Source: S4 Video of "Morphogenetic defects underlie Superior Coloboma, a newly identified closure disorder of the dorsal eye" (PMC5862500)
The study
The authors examine the superior ocular sulcus, a groove in the dorsal eye of vertebrate embryos, and test in zebrafish how signals that pattern the eye affect it and the nearby blood vessels.

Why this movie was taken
It is part of the basic description of the sulcus over time. It shows the eye of one Tg(rx3:GFP) zebrafish embryo, with no mutation or drug treatment mentioned. GFP marks the eye (optic cup and lens); here the signal is drawn as a grey 3D surface made from confocal z-stacks (slices 2-3 µm apart, about 60 µm in total). Single panel, lateral view, dorsal at the top; the choroid (inferior) fissure is in the ventral eye. The red asterisk and red arrows are the authors' marks for the sulcus, not signal. Filming starts at 22 h post fertilization; the printed clock runs from 0 to 160 min, with about 9 distinct time points (about 20 min apart, inferred). Scale bar length not stated.

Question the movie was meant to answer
How do the shape of the sulcus and the position of its two edges behave over time, if they change at all?

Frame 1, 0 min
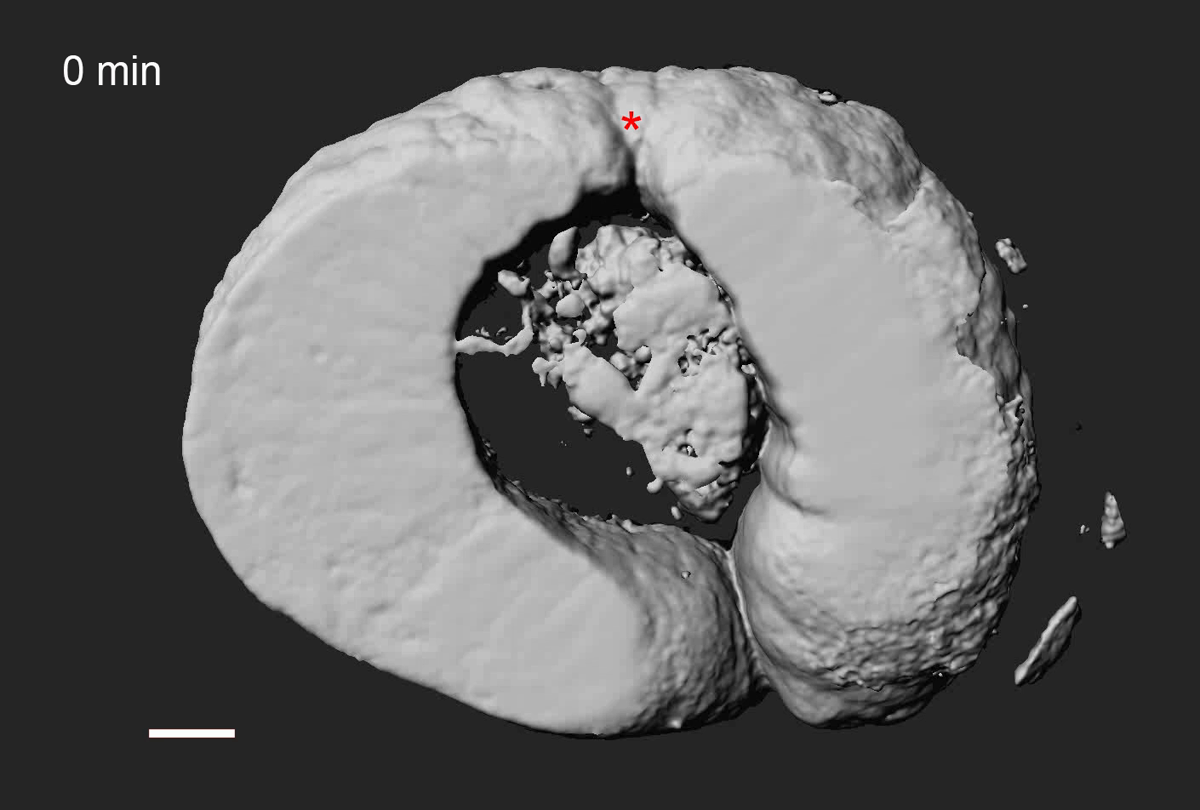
The optic cup of a 22 h zebrafish embryo is a folded neuroepithelium, mostly future neural retina, wrapped around the lens. In fish of this age, retinal cells are still moving around the rim into the cup as it finishes shaping. The cup is interrupted ventrally by the choroid fissure, a known route for vessels into the eye whose margins normally fuse later, and dorsally by the superior ocular sulcus, a transient groove that the dorsal radial vessel uses as guidance in other work [PMC7215994]. Dorsal BMP and ventral Hedgehog signals pattern this axis, but neither they nor vessels are visualised here. The rx3:GFP surface reports only tissue shape, so the movie asks whether the sulcus edges stay put or move relative to each other.

At the start, both openings are present. The sulcus, marked by the asterisk, divides the dorsal rim into two lobes as a wedge-shaped valley: its two edges lie a little over half a scale bar apart at the outer margin, about a quarter of a bar apart midway, and meet in a deep notch toward the lens. One edge is rounded and overhangs the valley floor; the other rises more gently. The ventral lobes curve inward and already lie close together along the choroid fissure, though a surface rendering cannot show whether they have fused. The lens appears fragmented, probably because its GFP is weak or uneven near the rendering threshold rather than because its cells are dispersed.

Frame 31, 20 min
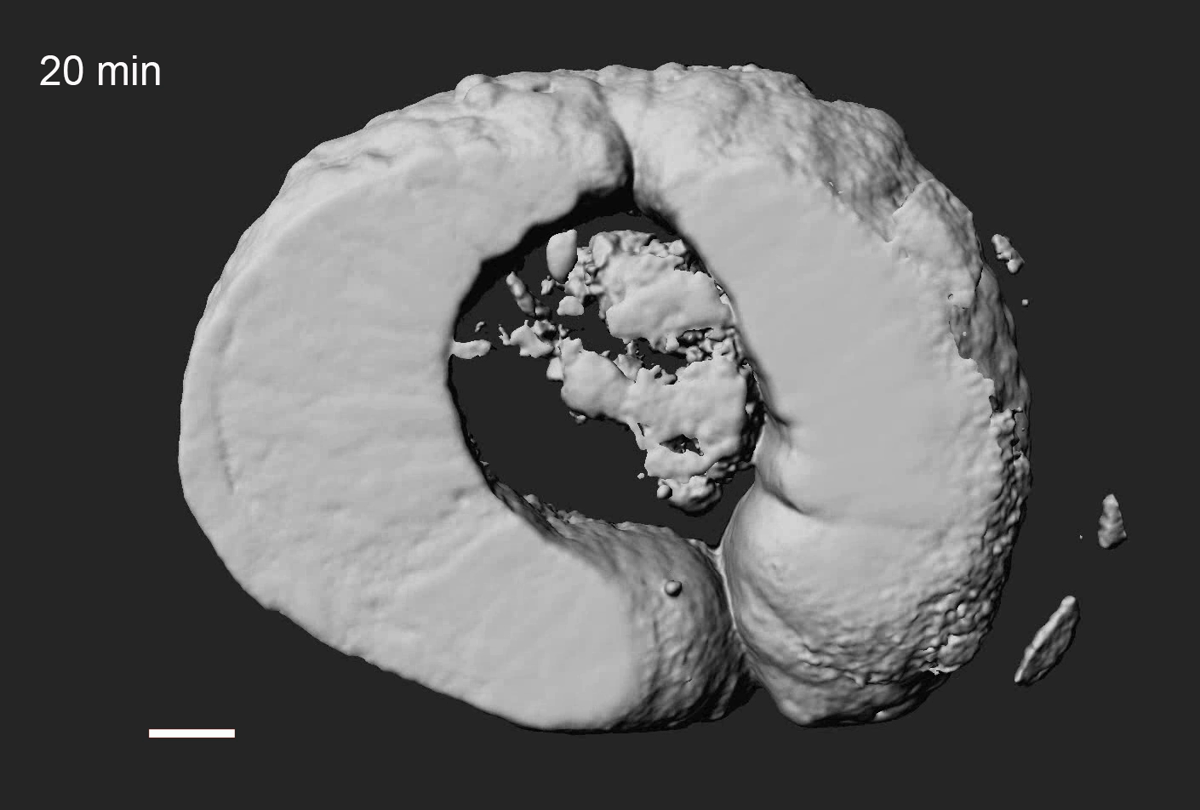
The dorsal cup keeps its sulcus at essentially the same place on the rim, but the groove looks tighter in its deeper part. The lobe with the rounded edge leans slightly further over the valley floor toward its neighbour, while at the outer margin the two edges stay as far apart as before, a little over half a scale bar. The valley therefore still opens as a wedge toward the outside and still ends in the notch facing the lens. Small shifts or shape changes of neuroepithelial cells along one margin, as the cup finishes morphogenesis, could produce this within 20 minutes. A slight change in embryo tilt or in the rendering threshold could do the same, and the asterisk hid part of the groove before, so one interval does not establish that the two edges are moving differently.

Ventrally, the lobes stay pressed together along the choroid fissure with little net change, and the lens cavity keeps its outline, although a little less of the lens surface is rendered inside it. The sulcus therefore persists without the cup being reshaped overall.

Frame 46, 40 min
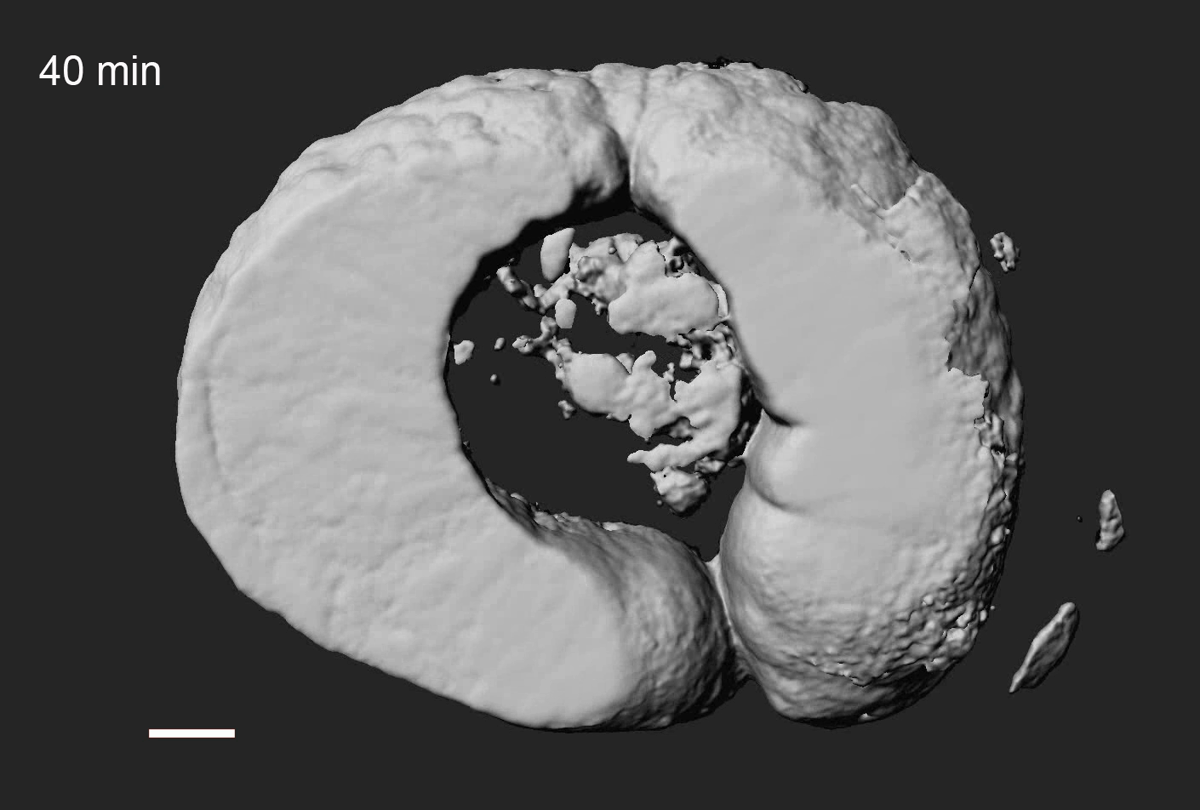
The sulcus holds its place on the dorsal rim, and its two margins still meet at the same notch facing the lens, so neither edge has clearly slid along the cup in 40 minutes. What changes is the steeper edge: it now curves down into the groove, leaving a shallow valley between two more similar, rounded shoulders. The narrowing seen at 20 min therefore did not continue, which weakens the idea that the lobes were steadily closing together. Neuroepithelial cells at that margin may be rounding the fold by changing shape or shifting slightly, but the cup's broad flat face is probably where the z-stack cuts it off, so a small change in depth or tilt could also expose more of this edge.

The choroid fissure lobes remain closely apposed. The lens pieces keep their overall position but cover less of the cavity than at the start, roughly 47% against 58%. This suggests patchy lens GFP dropping below the rendering threshold, through lower expression, bleaching or depth, rather than moving lens cells.

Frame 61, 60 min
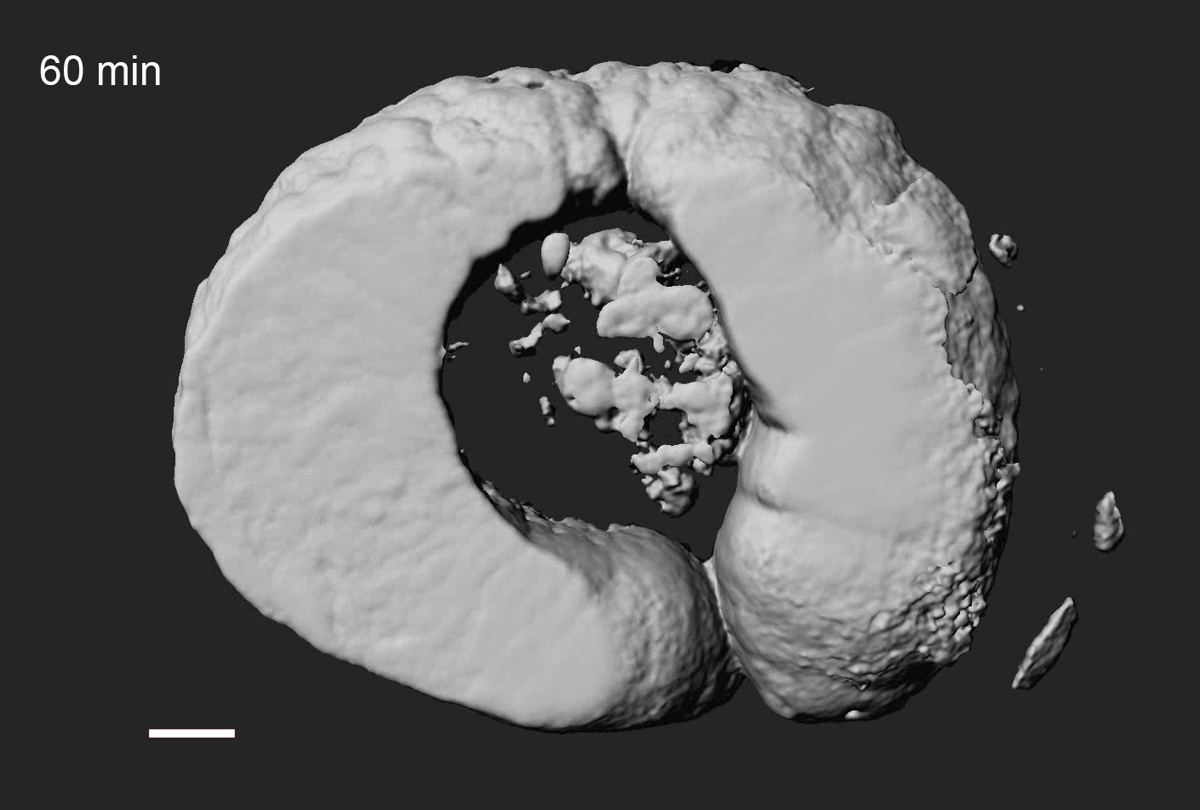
The two sulcus edges now change differently. The lobe with the originally rounded edge recedes and becomes more sculpted beside the groove: a second, shallow crease sets off a small knob of tissue next to the notch, and the flat face now ends short of it. The opposite edge stays almost where it was, and the notch keeps its place on the rim. Neuroepithelial cells at the first margin may be shifting or changing shape locally while the other margin holds, but the whole dorsal shoulder of that lobe also looks more rounded. A small tilt or drift in depth past the edge of the z-stack is therefore at least as likely, and one interval cannot show sliding of one edge.

The sulcus has neither closed nor clearly widened over the hour. The choroid fissure lobes stay apposed. The lens pieces keep their places while their rendered surface shrinks a little further, so the lens gives no sign of moving, only of dropping signal.

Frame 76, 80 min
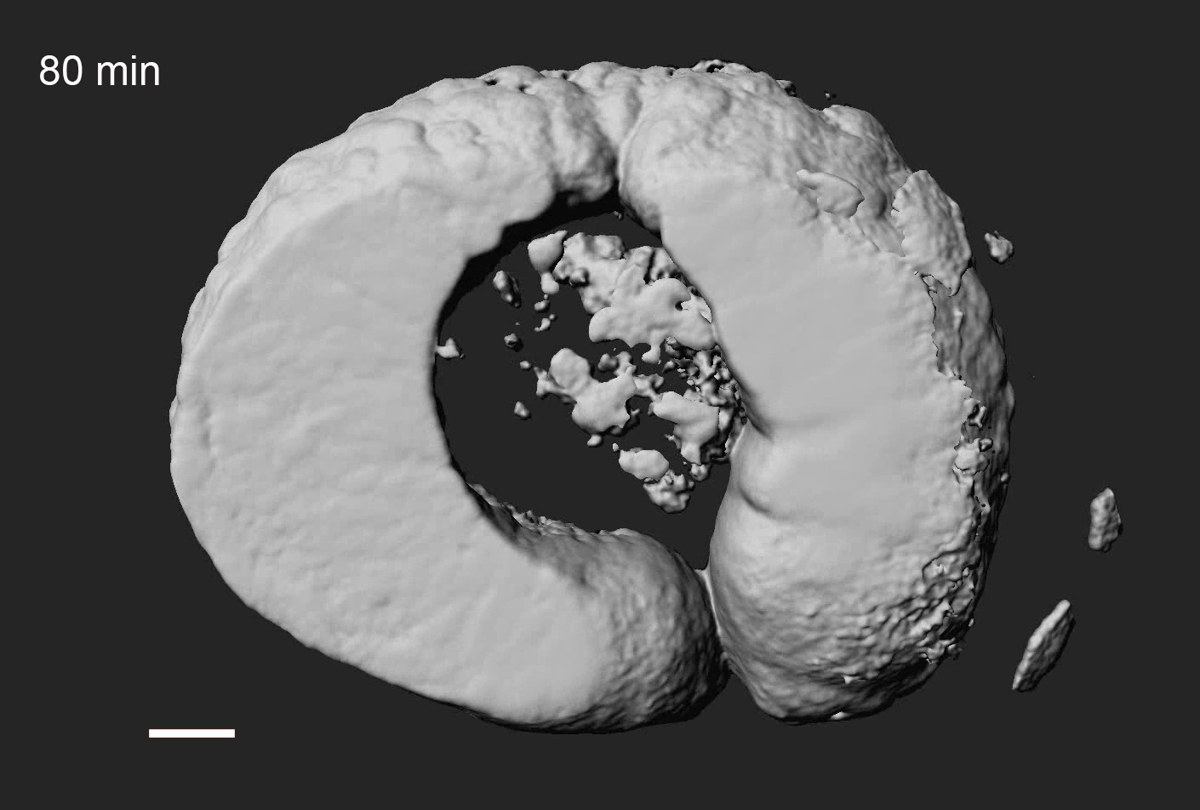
The sulcus persists at the same site on the dorsal rim, and its two margins are again more alike. The edge that held still in the last interval now rounds off beside the notch: its flat face stops short of the groove, exposing a curved shoulder. The opposite margin keeps its small knob, which meets that shoulder across a tight cleft at the notch, while midway to the rim the valley floor is now slightly broader, about a third of a scale bar against a quarter at the start. Neuroepithelial cells may be smoothing the fold locally, but a flat face retreating first from one margin and then the other fits the cup settling slightly in depth within the z-stack at least as well.

The whole eye drifts a little, but drift is not the only change: the inner margin of the knob-bearing lobe recedes from the lens more than its outer contour moves, so that wall looks 2-4% thinner. The fissure lobes stay apposed. The lens pieces hold their places and again lose a little surface.

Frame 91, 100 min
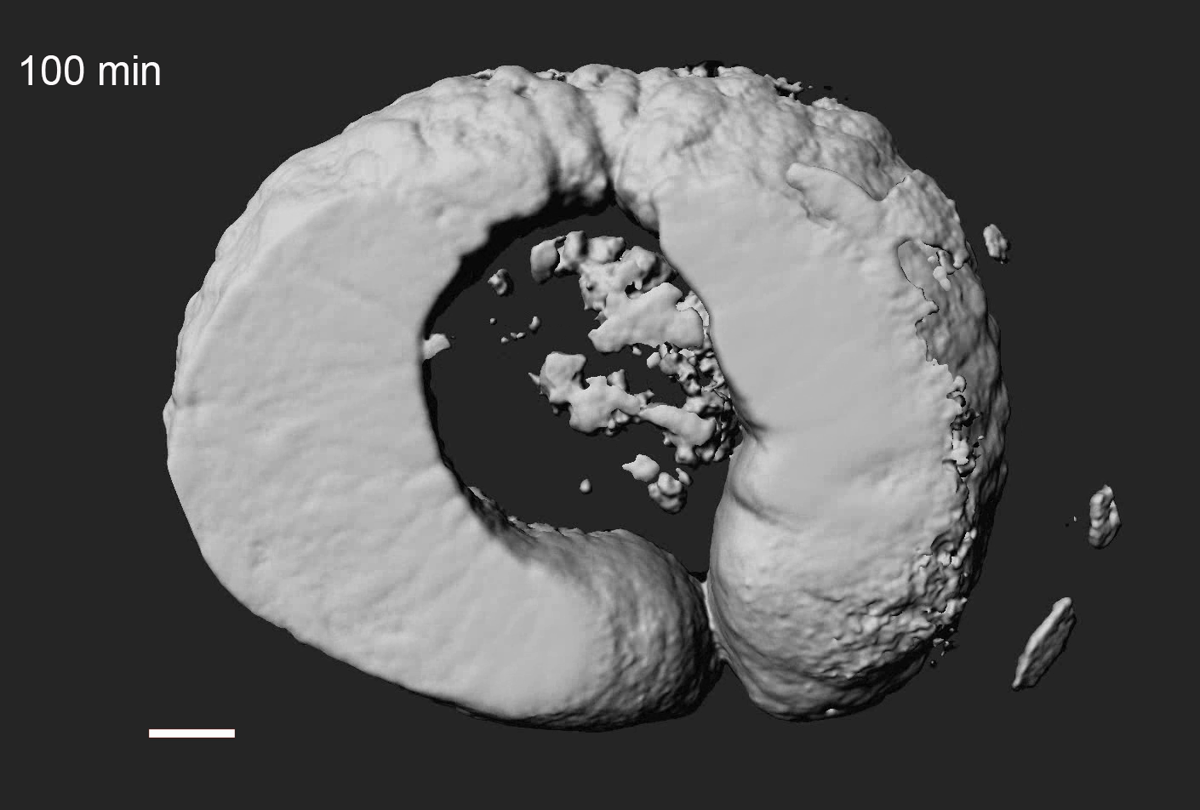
The sulcus stays open at the same site on the dorsal rim, and its two margins still meet at the notch facing the lens, so neither edge has clearly travelled along the cup by 100 min. The local fold keeps being remodelled. The secondary crease behind the small knob is more distinct near the lens, leaving the knob as a narrower ridge, while the opposite shoulder bounds the cleft less sharply. Neuroepithelial cells may be shifting or changing shape beside the groove, but changes this small could also come from a slight change in tilt or depth.

The lobe bearing the knob again sits slightly further from the lens along its inner margin, while the opposite lobe hardly moves below the dorsal rim, so the lens cavity looks marginally wider. Whole-eye drift alone does not explain that difference; slight cup growth or a different optical cut through a curved wall could. The choroid fissure lobes remain apposed, though a small gap opens where their contact ends toward the lens. The rendered lens shrinks clearly, from about 40% to a third of the cavity, without moving as a whole.

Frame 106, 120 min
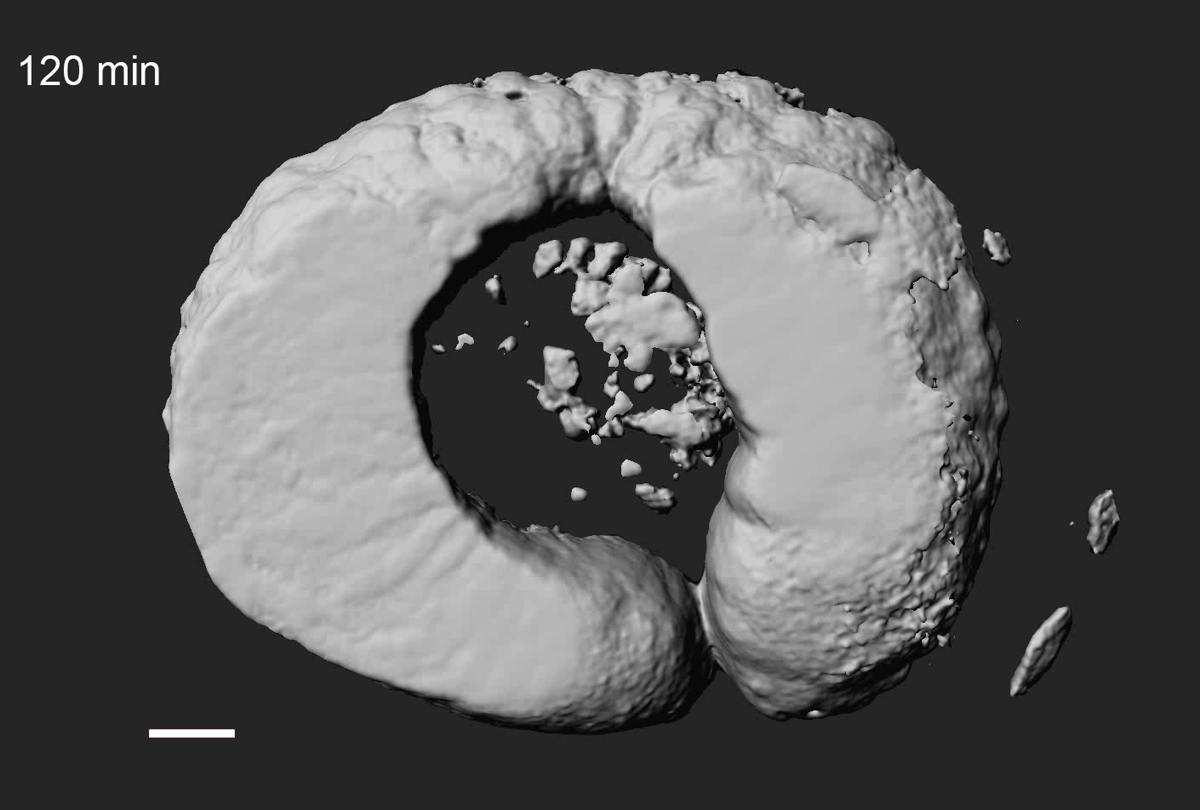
The sulcus stays at the same site on the dorsal rim, but the fold is now shallower where it faces the lens and its floor is broader: midway to the rim its two edges lie nearly half a scale bar apart, against about a quarter at the start. The secondary crease behind the knob softens near the lens, so the knob blends into its lobe along a smoother dorsal arc, but a faint crease remains further out. The opposite edge still bounds the groove as a fine, sharp line. Neuroepithelial cells may be smoothing the margin and letting the fold open out, but a slight change in tilt or signal could do this too.

The knob-bearing lobe recedes further from the lens along its inner margin while its outer contour barely moves, thinning its wall by about 5% in this interval, the largest step of a decline that has run since the first hour. This makes a real trend more plausible, either cup remodelling or gradual drift in depth through a curved wall, and the flat face at the edge of the stack has shrunk too. The choroid fissure lobes remain apposed below a slightly wider gap toward the lens. The lens signal keeps shrinking in place.

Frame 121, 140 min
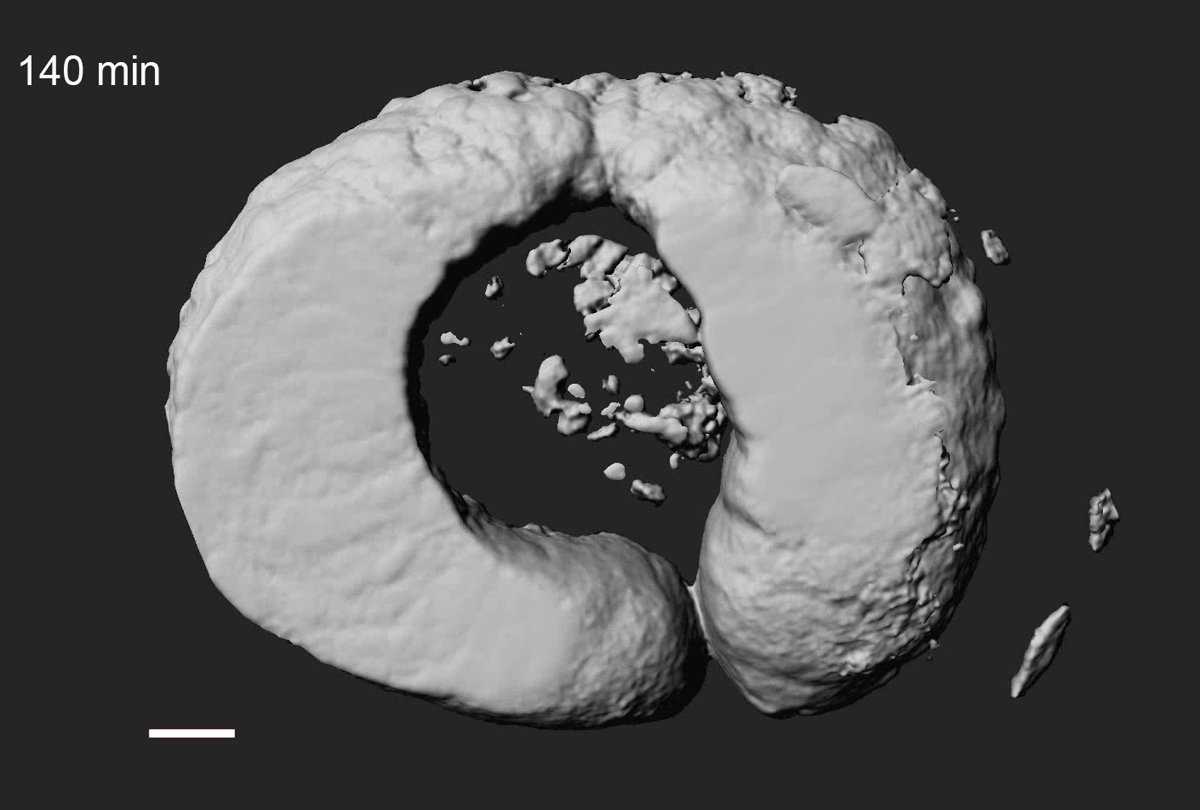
The sulcus stays open at the same notch facing the lens, but its two edges no longer look alike. The edge beneath the knob-bearing lobe holds its position and stands out as one steep crease, overhung by that lobe's rounded shoulder. The fine line marking the opposite edge fades midway to the rim, leaving only traces at the outer margin and beside the notch, so the wedge of valley floor now runs smoothly into the opposite lobe. The secondary crease behind the knob remains a separate, faint line further along its own lobe.

Neuroepithelial cells on the opposite side may be flattening that wall of the groove, but a tilt of a few degrees could also hide one edge. Losing sight of an edge is therefore not proof that it slid or that the groove closed.

The knob-bearing lobe's inner margin recedes slightly again, with its outer contour nearly unchanged, continuing the gradual trend. This favours a slow process, either wall remodelling or depth drift. The choroid fissure lobes remain apposed.

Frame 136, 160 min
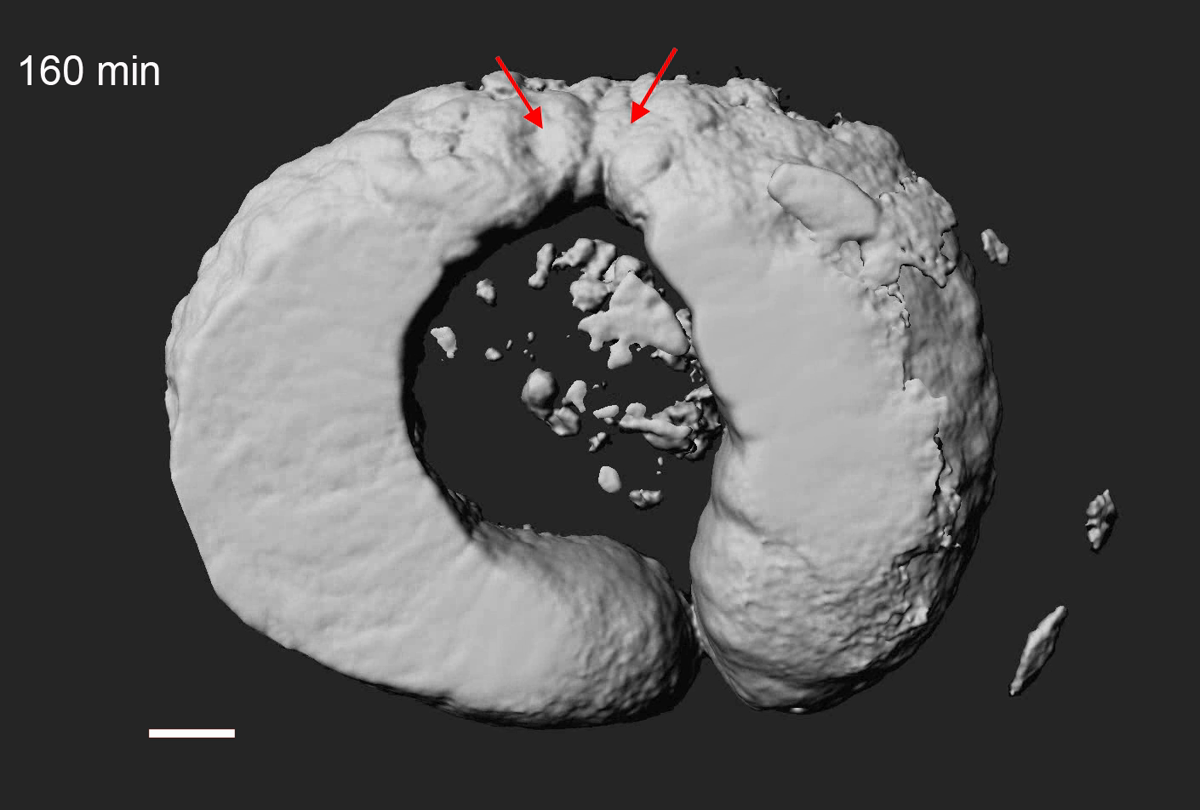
The sulcus is still open at the same dorsal site after 160 min, and its two margins, now marked by the authors' arrows about one scale bar apart, face each other as rounded shoulders. Both shoulders stand out more: the opposite lobe swells into a distinct bulge beside the groove, and on the knob-bearing lobe the crease behind the shoulder deepens again, setting it off as a second bulge. A strip of valley floor shows again between the two edges at the notch, so its merging into the opposite lobe at 140 min did not last. Neuroepithelial cells at the margins may be shifting or changing shape locally, though a slight tilt could also re-expose these folds.

Both inner margins of the cup shift slightly the same way, so the lens cavity no longer clearly widens; this interval looks more like whole-eye drift than wall thinning.

Across the movie, the sulcus keeps its site while its deep notch opens out: two edges that met at a point near the lens now have floor between them, and midway the floor is roughly half again as wide as at the start. The edges thus draw modestly apart, unevenly, and do not close. The choroid fissure lobes remain apposed.

